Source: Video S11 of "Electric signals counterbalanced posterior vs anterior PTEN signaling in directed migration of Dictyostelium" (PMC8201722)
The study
The authors apply direct-current electric fields (EF) to developed (starved, cAMP-pulsed) Dictyostelium cells of different genotypes, film them, and test what PTEN and related signalling do in the response.

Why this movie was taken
It follows PHCrac-GFP, a PH-domain reporter that binds PIP3, in cells that should be wild type, in an EF of 20 V/cm or more (the related figure uses 30 V/cm). The caption also mentions latrunculin A (LatA), which blocks actin polymerization. Single greyscale fluorescence panel; brighter means more GFP. The printed arrow runs from + (anode, left) to - (cathode, right). The methods give 20 s between frames; there is no printed clock or scale bar. Unsure: reporter, genotype and LatA are not labelled in the frames, so the identification rests on file number and caption, and it is not known whether or when LatA is present in this clip.

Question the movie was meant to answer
Where is the PHCrac-GFP signal in cells in an electric field, does it change over time, and how do the cells behave?

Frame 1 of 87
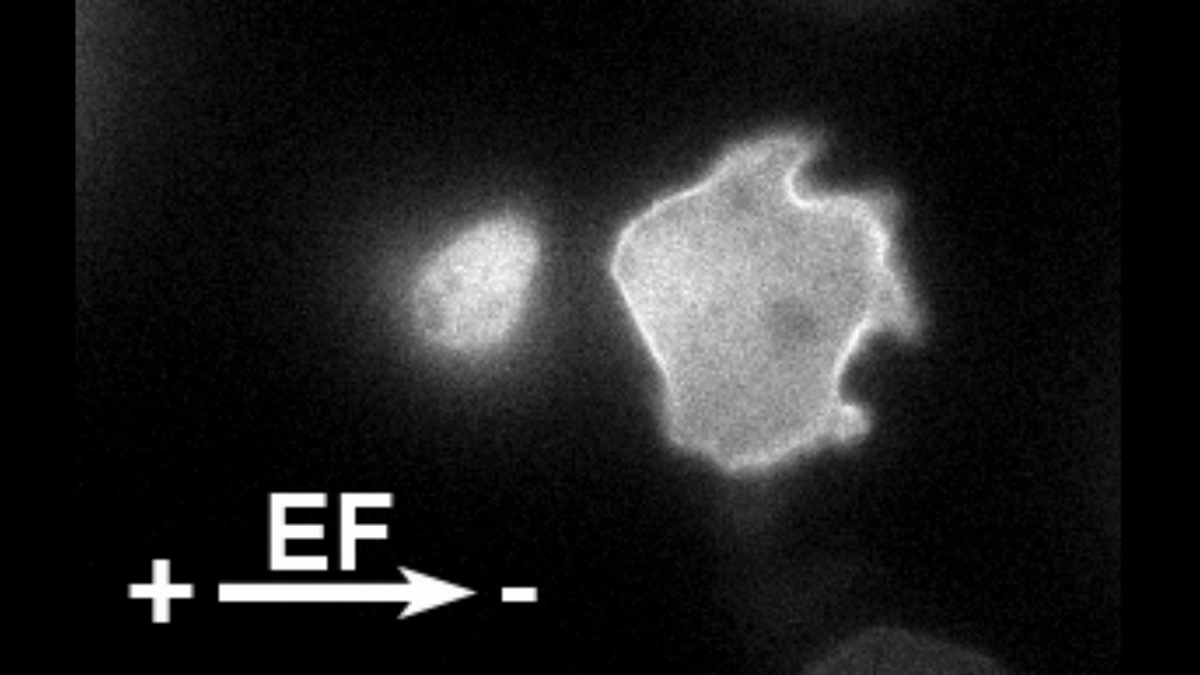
These are starved, developed Dictyostelium amoebae, which crawl by pushing out actin-driven pseudopods. From other work, PI3K makes PIP3 in the plasma membrane, PTEN converts it back to PIP2, and in a polarized cell PIP3 gathers at the front while PTEN holds the sides and rear. PHCrac-GFP, the presumed reporter here, waits in the cytosol and binds wherever PIP3 builds up, so a bright rim marks PIP3-rich membrane. Developed cells usually migrate toward the cathode in a field; the test is whether a strong field places PIP3 on one side, and whether that matches where the cell protrudes. The genotype is in real doubt: this same clip is also deposited as Video S12, captioned as pten- cells with PH-Crac spread evenly over the membrane, so these cells may lack PTEN.

At this moment the large, spread cell carries PIP3 around most of its edge rather than in one front patch, with about the same rim strength on both field-facing sides. The reporter lines the smooth anode-facing membrane as well as the ragged cathode-facing side, where lobes flank deep notches, possibly ruffles or macropinocytic cups. In other work, cells without PTEN phosphatase activity raise PIP3 uniformly along the membrane (PMC6203803), so this rim fits that genotype, though it does not prove it. The lobes suggest working actin, arguing against full LatA block, since treated cells round up and become immobile (PMC3199247). The darker interior spot is probably a vacuole or the nucleus. The smaller neighbour is compact, with reporter mostly cytosolic and no clear rim, though its blurred halo suggests it lies partly out of focus. One frame cannot show direction of movement or how long the field has been on.

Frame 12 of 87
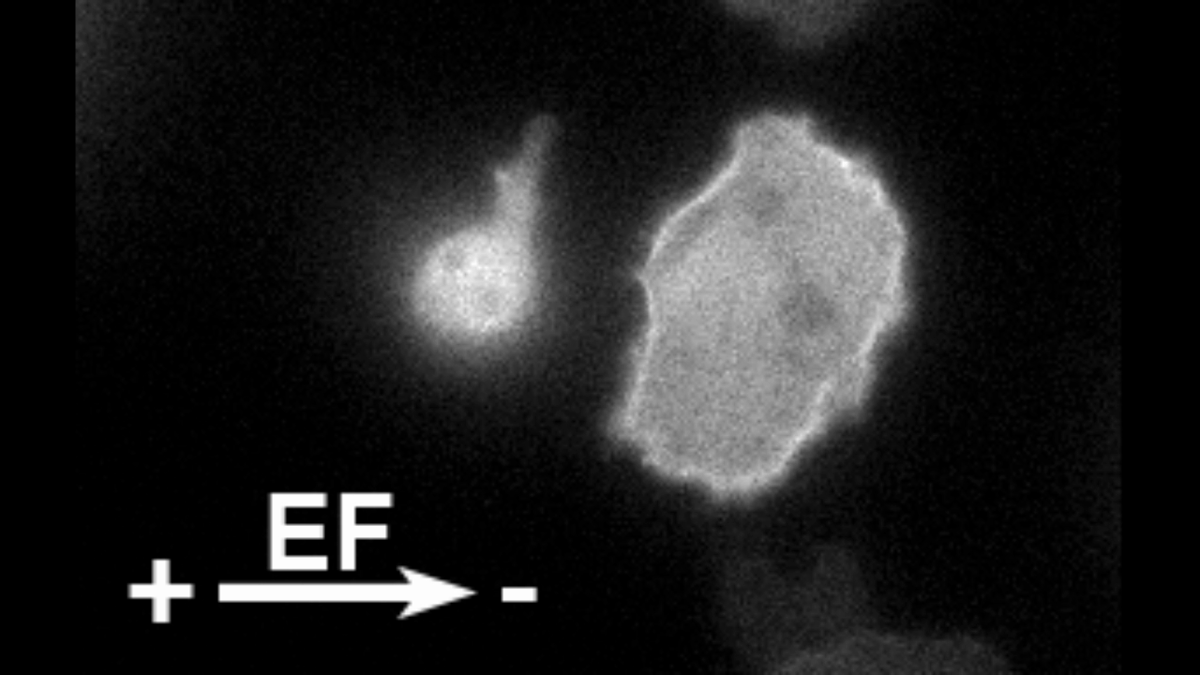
The large cell keeps remodelling its edge without settling on a front, so over about 1 minute it changes shape but barely travels (each image is held for about four frames, and 20 s probably separates images). On its cathode-facing side a narrow projection stretches out within one image step, then withdraws, and the notches open out and fill in, leaving a rounder margin. Meanwhile its lower anode-facing corner pushes outward, so protrusion is not confined to the cathodal side. This turnover supports working actin in this cell.

PHCrac-GFP lines both field-facing sides. The cathode-facing rim is the stronger one for two images, about 1.25 times the cell interior against 1.1 on the anode-facing side, but the two are level again by the end of the minute, so PIP3 has not become lastingly one-sided. The withdrawing projection was no brighter than the adjoining rim, so protrusion and PIP3 enrichment do not match closely here. Widespread PI3K activity, or too little PTEN restraint, could probably sustain such a rim. The notches flatten without an obvious internal vesicle, weakening the macropinocytic cup idea.

The small neighbour rounds its body and grows a thin process roughly across the field, still without a clear PIP3 rim.

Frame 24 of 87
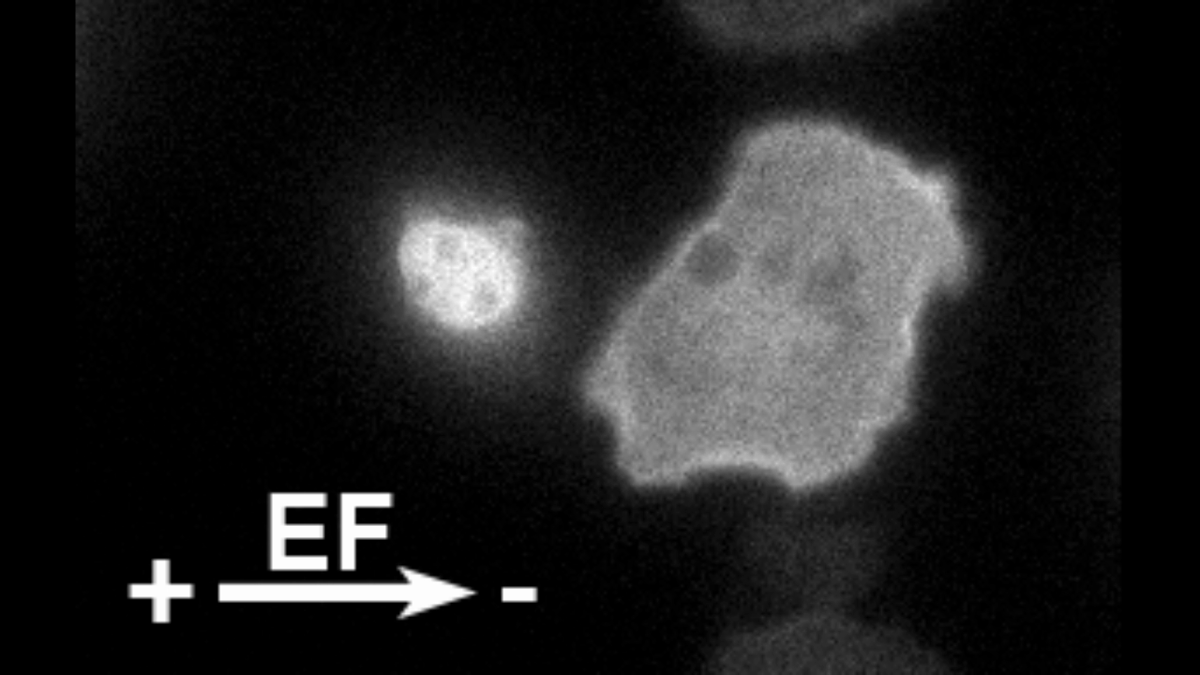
The large cell is now protruding toward both electrodes at once, so it broadens instead of moving off, and its footprint grows by about a fifth in about 1 minute. It pushes a lobe from its upper cathode-facing corner. The lobe first bulges beyond a rim of PHCrac-GFP still marking the old edge, then gains reporter as it enlarges. Its lower anode-facing corner also advances. The cell probably has competing actin-driven fronts that the field has not resolved into one.

PIP3 is becoming patchier: the rim fades along the upper margin and upper anode-facing side, though a focus change could contribute. It stays bright in the cathodal lobe, but also in the lower edge as that edge draws inward between two corners, so PIP3 does not simply mark advancing membrane. That hollow could be a cup.

A vacuole rounds up beside the anode-facing membrane without a PIP3 coat. Filling within about a minute fits a contractile vacuole, which in other work lasts roughly 0.5-2 minutes in cells placed in water (PMC7262877), better than a fresh macropinosome. The small neighbour withdraws its process, briefly pushes out a blunt bump on its anode-facing side and takes it back, and brightens slightly throughout, probably by thickening as its outline shrinks.

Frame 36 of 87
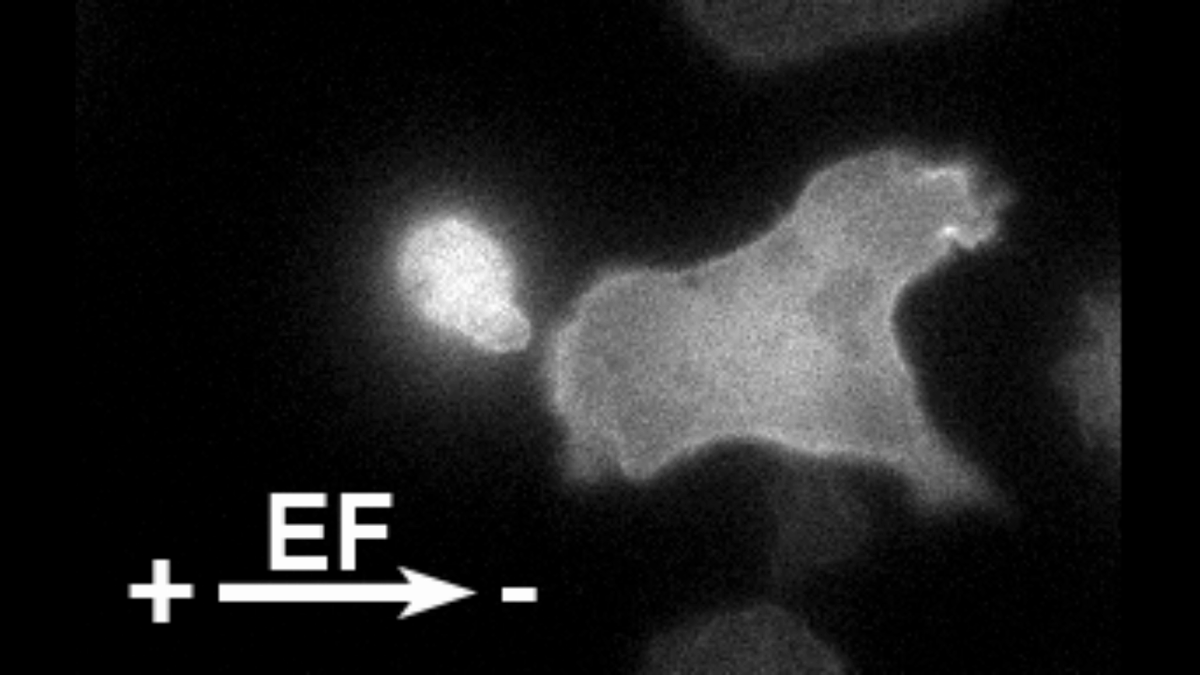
The large cell is being drawn out along the field by fronts at both ends. One arm reaches toward the cathode and ends in a ruffled tip carrying the brightest PHCrac-GFP of the interval, while a broad lobe advances toward the anode with a weaker PIP3 rim. The cathodal bias in PIP3 is therefore local and late, and the field has not silenced the anodal front.

New protrusions repeatedly start dim outside an older bright rim, first at the anodal end, then at the lower cathodal corner, which becomes a dim, tapering extension. PIP3 probably builds after the membrane advances, although thin protrusions also contain less fluorescent cytosol. Between the arms, the edges pull into smooth arcs, as expected of a contractile cortex stretched between adhesions. The lower hollow widens without closing, weakening the cup idea.

The vacuole fades, by discharge or by leaving focus. The small neighbour elongates and pushes out a blunt bud toward the large cell, either a pseudopod or a bleb. This continued protrusion still argues against full LatA block.

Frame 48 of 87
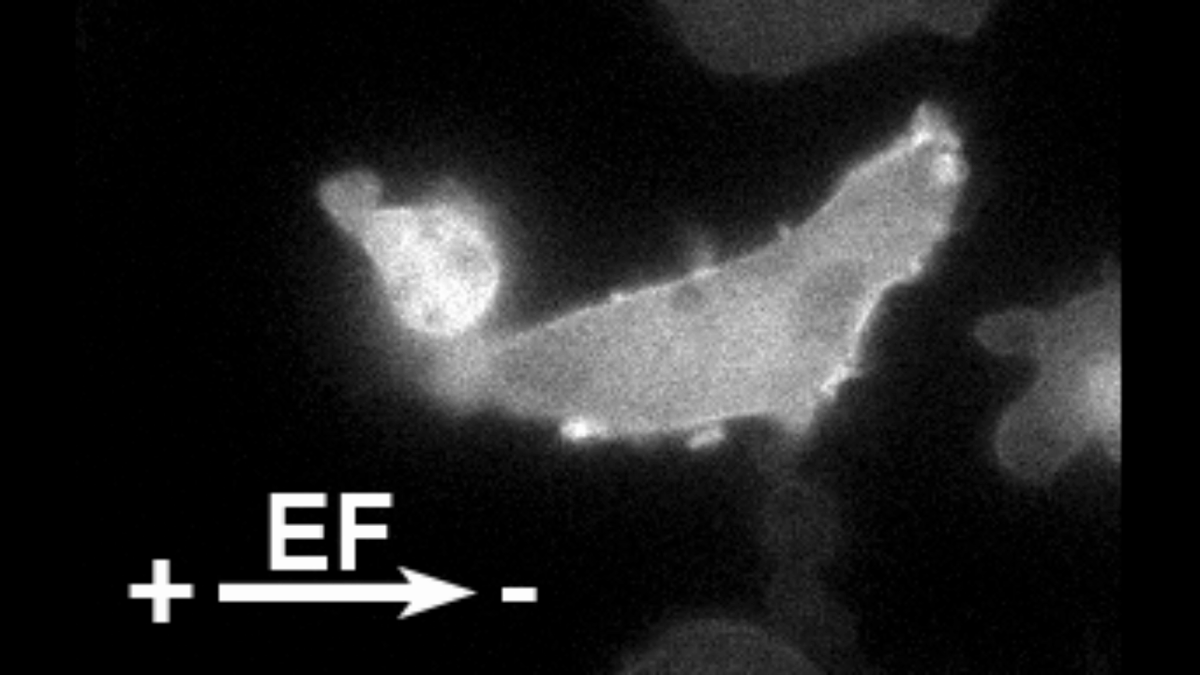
The large cell is giving up its side lobes and contracting into a narrow curved band, so retraction outweighs protrusion. The lower cathodal extension goes first, leaving thin fibres probably still stuck to the substrate; the lower anodal lobe advances briefly, then withdraws. The surviving anodal end tapers toward the small neighbour, where their signals overlap. The cathodal arm turns across the field instead of gaining ground toward the cathode.

PHCrac-GFP stays bright at that arm's tip, but new patches also appear at the retracting cathodal corner and later along the lower, anode-end margin. Such PIP3-like patches therefore mark withdrawing edges too, unless folded, piled-up membrane explains part of their brightness. Small knobs along the margin fit such folding or retraction remnants.

The small neighbour withdraws its earlier bud and sends a new process toward the anode, which swells at its tip. This and the blunt lobes on a dim cell farther toward the cathode show that protrusion continues without a shared direction; blebbing could contribute, making them weaker evidence against LatA.

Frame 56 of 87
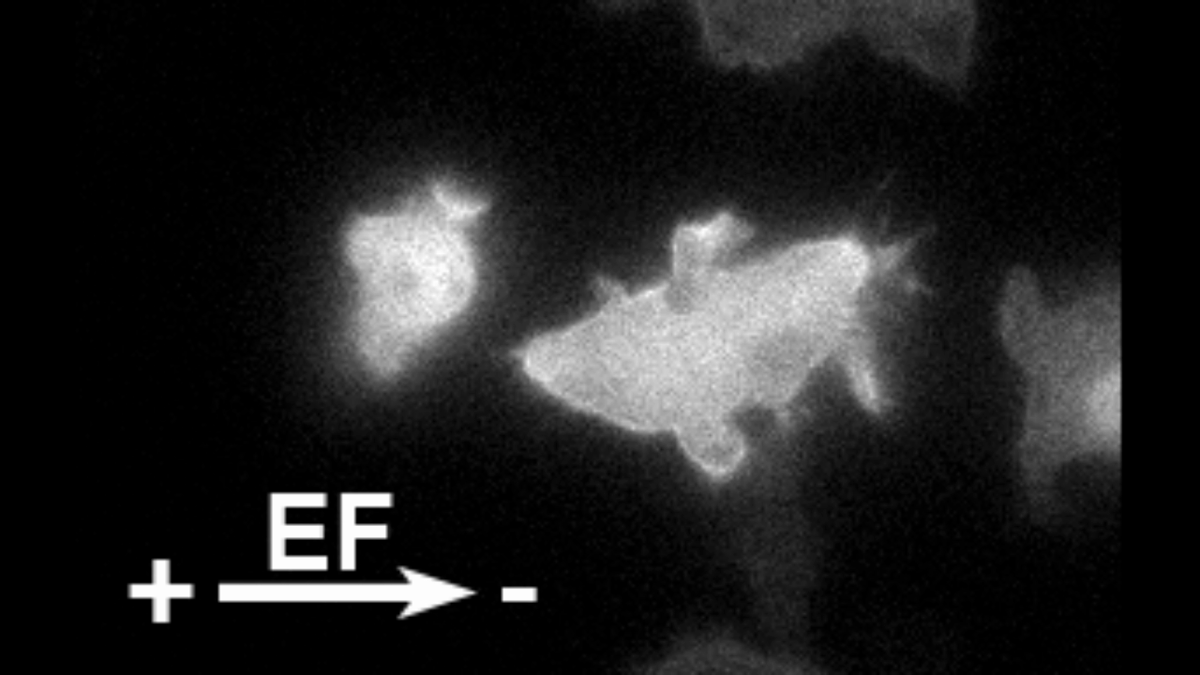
The large cell is now shortening along the field from both ends while starting new protrusions on its flanks. The cathodal arm withdraws first, then the anodal tip pulls clear of the small neighbour. Fine, forked strands left beyond the cathodal end are probably retraction fibres, so this end is losing ground.

PHCrac-GFP briefly caps the retreating cathodal tip, then that cap weakens while the anodal tip, also drawing back, stays bright. This strengthens the case that PIP3-like signal does not mark only advancing membrane. The interior brightens as the rim loses contrast, probably from thickening, with reporter release from the membrane possible.

A smooth, stalked bulb on the upper flank could have begun as a bleb, but it spreads into a bright, ruffled tip. Opposite it, a curling lobe rounds up with a reporter-lined rim. These shapes favour renewed actin assembly across the field axis.

The small neighbour swaps its anodal process for a bright flap on its cathode-facing side and a blunt lower extension, so it too lacks one stable front.

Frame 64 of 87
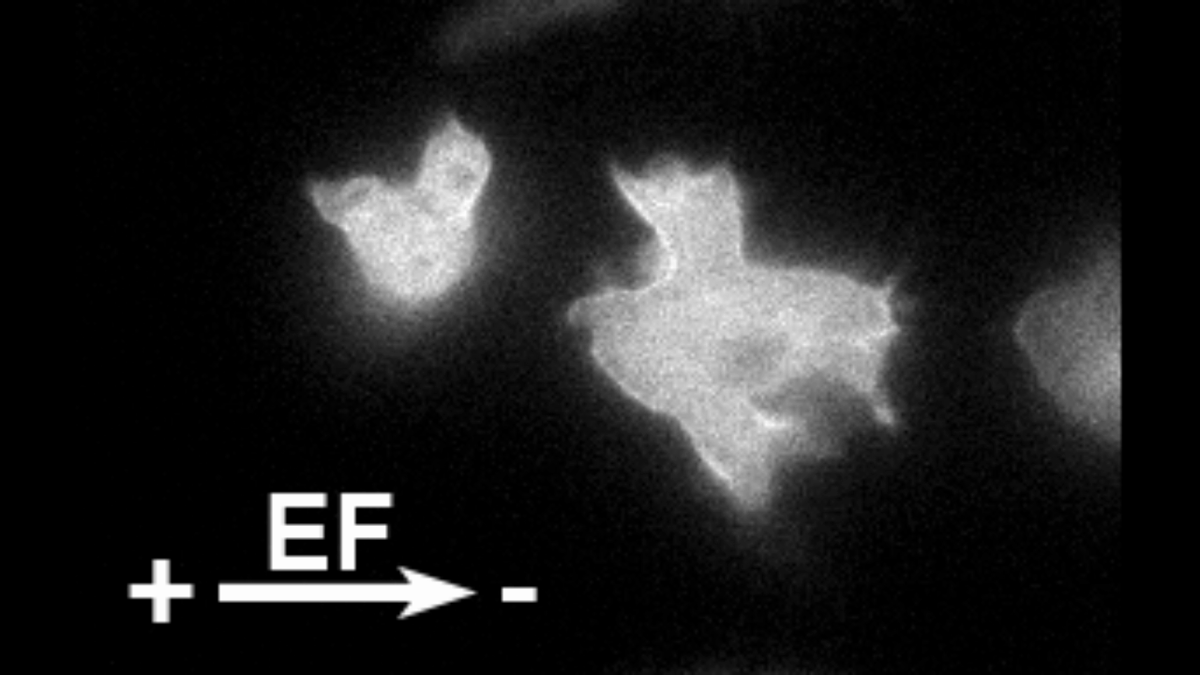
The large cell is now spreading across the field. Over about 40 seconds its upper ruffled bulb widens into a broad, jagged lobe and the opposite curling lobe lengthens into a tapered arm, while the anodal tip keeps drawing in. This supports actin-driven protrusion over blebbing, again with no shared direction. The cathodal end recovers a little, filling in among its retraction fibres before slipping back slightly, so its loss of ground was not lasting.

PHCrac-GFP no longer forms compact caps on the two earlier tips, although the cathodal margin keeps a thin, broken bright edge. It now stands out along the smooth, anode-facing edges of the two new lobes, especially in the concave notch above the anodal end. These edges are not clearly the fastest-advancing ones. Dim material lies outside bright lines in this notch and in the lower cathodal hollow. It could be thin membrane spreading past an older PIP3-rich rim, or a part of the cell raised out of focus; folded membrane could also brighten those lines.

The small neighbour retracts its lower extension and grows two horns, one holding a dark vacuole-like spot, so its fronts also remain split.

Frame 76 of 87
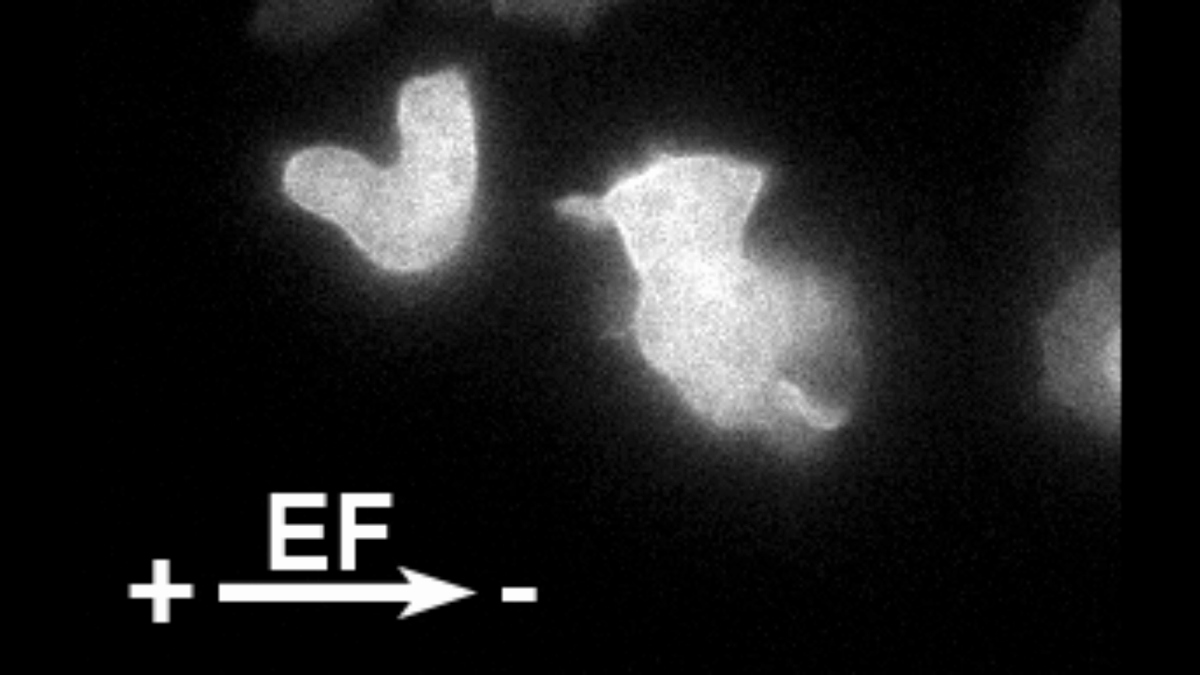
The large cell is drawing into a thicker, shorter body, giving up its cathodal arm over about 1 minute while its upper lobe keeps remodelling. The cathodal tip first smooths into a PHCrac-GFP-lined edge, then shrinks to a bright point and loses its sharp outline. A blurred bulge remains there while the anode-facing edge stays sharper, so this part has probably lifted off the substrate; the lower cathodal hollow now looks more like raised membrane than a thin sheet. The cell interior brightens as the footprint shrinks, as expected if the body thickens, and this also lowers the contrast of any rim.

PIP3-like signal stays mobile: in the upper lobe it is strong on the cathode-facing rim, then at the anodal corner as the lobe widens that way. A narrow process later reaches toward the anode without a strong rim, while a bright fold marks the lower cathodal corner as the lower arm, after briefly extending a dim, blurred tip, retracts.

The small neighbour lengthens both horns into smooth, blunt arms, with dim extensions preceding the filled tips. Continued protrusion still argues against full LatA block, though the smoother outline could reflect reduced ruffling.

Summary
In developed Dictyostelium, PI3K makes PIP3, PTEN removes it, and PHCrac-GFP (the presumed reporter) binds where it accumulates. Here the large cell never resolved these signals into one lasting front. The clip holds only 20 different images, each shown for about four frames, so at 20 s per image it covers about 6.3 min, and the last image is held from frame 76 on. The cell began spread, with a PIP3-like rim of similar strength on its anode- and cathode-facing sides. By about 2 min it was protruding toward both electrodes, with a patchier rim. Around 3 min two opposing arms stretched it along the field, with the brightest signal at the cathodal tip. It contracted into a curved band by about 4 min, then shortened and started flank protrusions by 4.7 min. These spread across the field by 5.3 min. By 6.3 min it was thicker, its cathodal arm had gone, and a thin process pointed toward the anode. The small neighbour changed from compact to two-armed, mostly without a clear PIP3 rim. Repeated ruffling and protrusion argue against full actin block throughout.

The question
This movie answers partly. PHCrac-GFP is cytosolic with a mobile rim in the large cell: on both field-facing sides in frame 1, briefly stronger toward the cathode in frames 4-8, patchier in frame 24, biased to the cathodal tip around frame 36, at that tip but also on retracting edges in frame 48, on flank protrusions in frame 56, and on the upper lobe and a lower cathodal fold in frame 76. No one-sided distribution lasts. The cells keep changing shape with competing fronts and show no sustained cathodal migration. This is probably not the wild-type response. The same clip is also deposited as Video S12, captioned as pten- cells with PH-Crac evenly over the membrane, and the file numbered S10 shows a labelled no-field, field and LatA series in which cells carry cathode-facing crescents that persist when LatA has rounded them; the files may be shifted by one. An all-round rim with competing fronts fits PTEN loss: in other work, cells without PTEN phosphatase activity have uniformly raised PIP3 and push out lateral and posterior pseudopods (PMC6203803). Genotype is still unlabelled, only one cell is well resolved and no frames are known to precede the field, so the movie alone cannot show that the field or PTEN loss caused these patterns.

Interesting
1. New protrusions often appear dim outside an older bright rim, and bright patches also sit on retracting edges. PIP3 may follow rather than start some protrusions. Confidence is moderate, because images are probably 20 s apart and thin or folded membrane also changes brightness. Test: image PHCrac with an actin reporter and a neutral membrane marker, faster.

2. The large cell's footprint grows by about 30% to frame 28, then falls by about 45% by frame 76, leaving probable retraction fibres and a blurred, perhaps lifted, cathodal part. The interior brightens as it shrinks, as expected from thickening. A strong field might weaken adhesion or raise contractility. Shrinkage is clear; the cause is uncertain. Test: image adhesion by interference reflection or TIRF and label myosin II, with field-off and lower-field controls.

3. The small neighbour, and a dim cell below the large one between frames 1 and 56, shift toward the anode, although the neighbour moves even farther across the field. A dim cell above shows no matching anodal shift between frames 12 and 56, so uniform stage drift is not enough. This could be weak anodal migration, random crawling or flow. Confidence is low. Test: track many cells of known genotype against fixed beads, then reverse the field.

